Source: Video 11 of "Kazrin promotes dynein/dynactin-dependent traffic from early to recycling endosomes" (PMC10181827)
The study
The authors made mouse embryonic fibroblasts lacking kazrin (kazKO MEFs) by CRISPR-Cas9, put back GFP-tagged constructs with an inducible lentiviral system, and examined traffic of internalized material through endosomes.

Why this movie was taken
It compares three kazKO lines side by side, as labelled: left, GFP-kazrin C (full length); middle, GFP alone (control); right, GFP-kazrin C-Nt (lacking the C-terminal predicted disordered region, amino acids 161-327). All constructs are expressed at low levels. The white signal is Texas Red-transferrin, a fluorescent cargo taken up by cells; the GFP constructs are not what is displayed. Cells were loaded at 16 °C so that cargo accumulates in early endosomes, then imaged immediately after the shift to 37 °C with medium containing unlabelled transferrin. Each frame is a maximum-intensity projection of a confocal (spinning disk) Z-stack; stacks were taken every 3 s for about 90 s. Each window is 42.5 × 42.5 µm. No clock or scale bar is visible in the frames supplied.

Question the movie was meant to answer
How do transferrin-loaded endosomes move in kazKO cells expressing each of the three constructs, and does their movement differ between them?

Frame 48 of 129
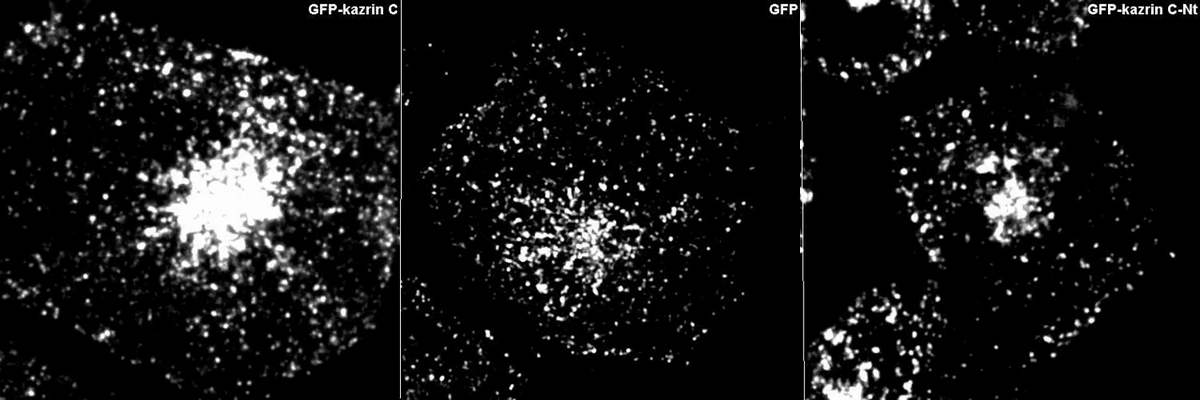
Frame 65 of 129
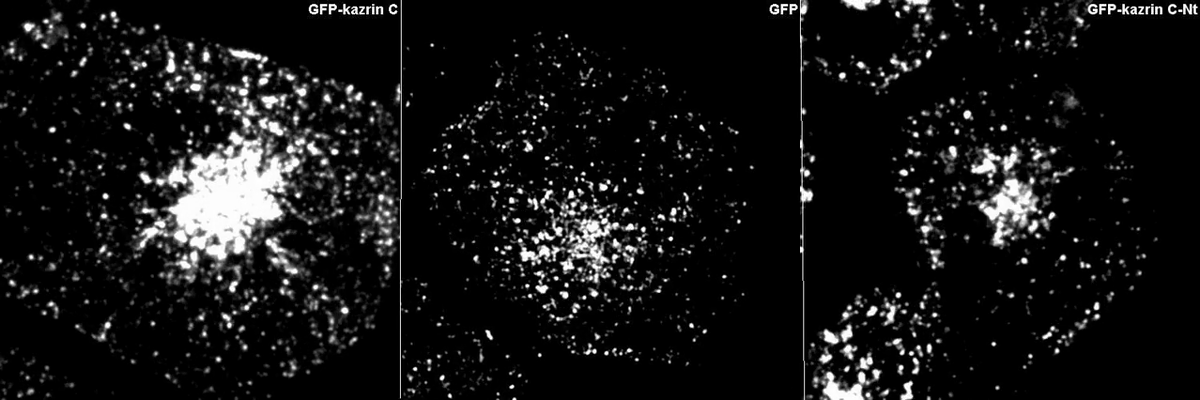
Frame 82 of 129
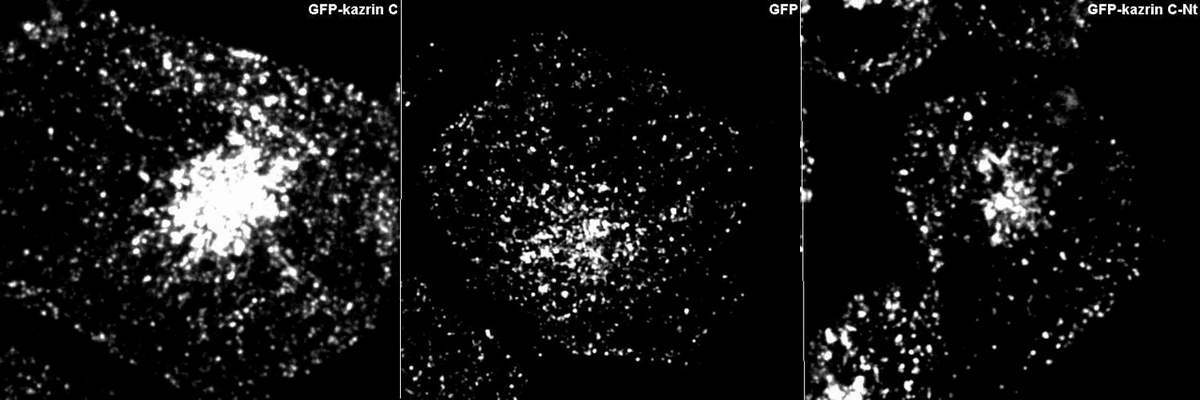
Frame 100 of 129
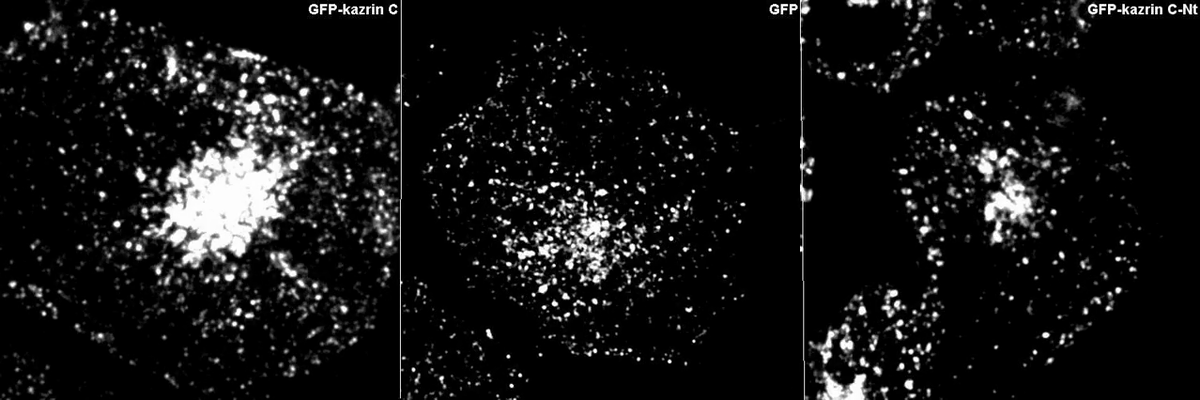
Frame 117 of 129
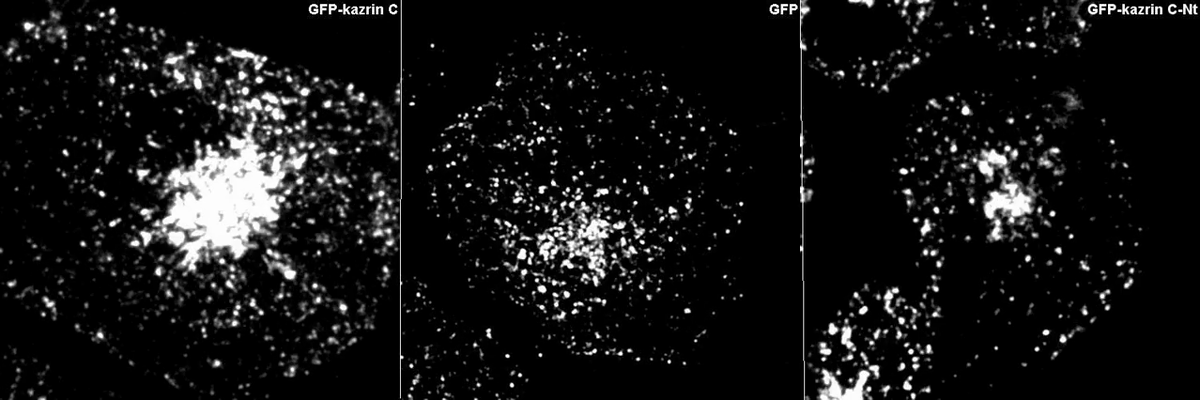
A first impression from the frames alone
A stationary endosomal body outside the central mass collects transferrin from both directions. The body stays within about half a micrometre for nearly a minute. The strand linking it to the mass changes from paired lines (frames 57-65) to a detached piece (96-100), a short rod (107-110), and faint trailing beads (117-125). Notes 6-7 record one endosome running inward to it (about 2.6 µm in 12 s) while the strand's inner end drifts outward to it. Simple centripetal transport predicts passage into the mass, so this looks like a peripheral collecting or sorting station. Inferred causes are a sorting endosome anchored at a microtubule crossing, balanced dynein and kinesin, or a tether to ER or actin. Vesicles queuing on one track remain possible.

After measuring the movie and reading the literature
Bright endosome holds position while others approach it
In one cell a single bright transferrin-filled endosome held nearly still for about a minute while one strand closed up on it from the inside and one small endosome ran up to it from outside; such run-ins happen no more often than chance here, and the movie does not show that it kept the cargo from outside.

The claim needs four tests: that the body stays put, that cargo converges from both sides, that each arrival leaves a lasting gain, and that arrivals exceed chance. The first two hold in projection, for one body in one cell. The third fails for the outer arrival and the fourth fails. Whether anything fused, and at what depth, cannot be tested in clipped projections.

Against the claim. After the outer endosome reaches the body, signal jumps for one stack and returns; means before and after agree within their spread at four radii, although the arriving endosome measured about 7-10k. The strand loses more than the body gains. In this cell 66 of 320 directed runs head onto a bright persistent spot, against 63.7 expected from random headings, using a detector that recovers the known arrival; none of the other four full-field cells shows a clear excess. The body is present from the first stack, and its growth (1.35x late/early, 1.73x from minimum) lies within that of other confined spots, of which 15-16% reach 1.3x and 19-26% reach 1.6x in the three cells.

For the observation. The body holds its place for about 55 s. The strand passes through the forms the first reader described, and its inner end creeps outward about 2.5 µm over the movie. One endosome runs inward 2.9 µm in 12 s on the same line and is then not separate. One strand piece joining at stacks 15-17 leaves a rise that lasts. So only the strand side shows anything like collection, once.

Causes are untested. No microtubule, ER, actin or endosome marker is displayed, and the creep could be local flow.

The paper already says that long trajectories are followed by confined movement, and shows a trajectory ending in a confined spot in another cell. Its Figure 6 supplement 2 projects this very cell, with the inward track marked up to the body, without comment on convergence. The nearest outside result, PMC7194439, shows confined EEA1 vesicles uniting with incoming ones. PMC3167862 describes run-and-rest motion and PMC9359993 kiss-and-run.

My reading, an inference: an ordinary confined endosome meeting neighbours (about 60%), with queuing or passing contact next (about 25%). A dedicated two-sided collecting station is not supported.

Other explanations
A. Queuing, passing contact or kiss-and-run, without lasting transfer (about 25%). FOR: two lobes at stacks 15-16, side lobe at 19-20, rod at 24-26, and a one-stack jump with no retained signal after the outer arrival. AGAINST: compact round spot at 27-29; no departing endosome was identified.
B. Projection overlap at different depths (about 10%). FOR: clipped, Gaussian-filtered maximum projections (Methods); chance-level arrivals. AGAINST: the runner's line points at the body and ends there. Cannot be tested without raw stacks.
C. Specialised collecting station, anchored at a microtubule crossing or tethered to ER or actin (about 5%). FOR: persistence, one arrival from each side. AGAINST: n = 1, no retained gain from outside, arrivals at chance, ordinary growth, no marker.
D. Slow local flow moves the strand (compatible with A-C). Patch correlation gives outward sums of 1.3-1.6 µm in the strand sector and 1.3-1.7 µm at 165-195 degrees, about 0 or inward elsewhere: inconclusive.

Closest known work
Nearest: PMC7194439 (opened passages). Live HeLa: most EEA1 vesicles oscillate in a limited area, some fuse, and incoming EGF vesicles unite with nearby EEA1 vesicles. Same: a confined endosome meeting incoming cargo. Differs: two colours, EGF, union shown. Left as new here: only one example of a strand from the perinuclear side closing outward on a confined transferrin spot, without proof of transfer.
PMC10181827 (source, opened): same cell projected, inward track marked.
PMC3167862 (opened passages): Rab5 endosomes alternate runs and stationary pauses; dynein drives long inward moves. No convergence.
PMC9359993 (opened passages): kiss-and-run of Rab5 vesicles with sorting endosomes; its introduction reports FERARI-dependent kiss-and-run for transferrin recycling in mammalian cells. No strand-end station.
PMC9845747 (abstract only): review of stop-and-go, bidirectional motion with fusion and fission.

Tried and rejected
Balance of body against strand: not conserved, clipped. Lasting gain from the outer arrival: none at four radii. Growth as unusual: within range. Excess of runs onto bright persistent spots: none in any full-field cell; earlier versions of this detector did not recover the known arrival and are withdrawn as evidence. Panel drift: at most 0.9 px. Local flow: inconclusive. Not testable from these files: depth, fusion, endosome identity, microtubules, unclipped signal.

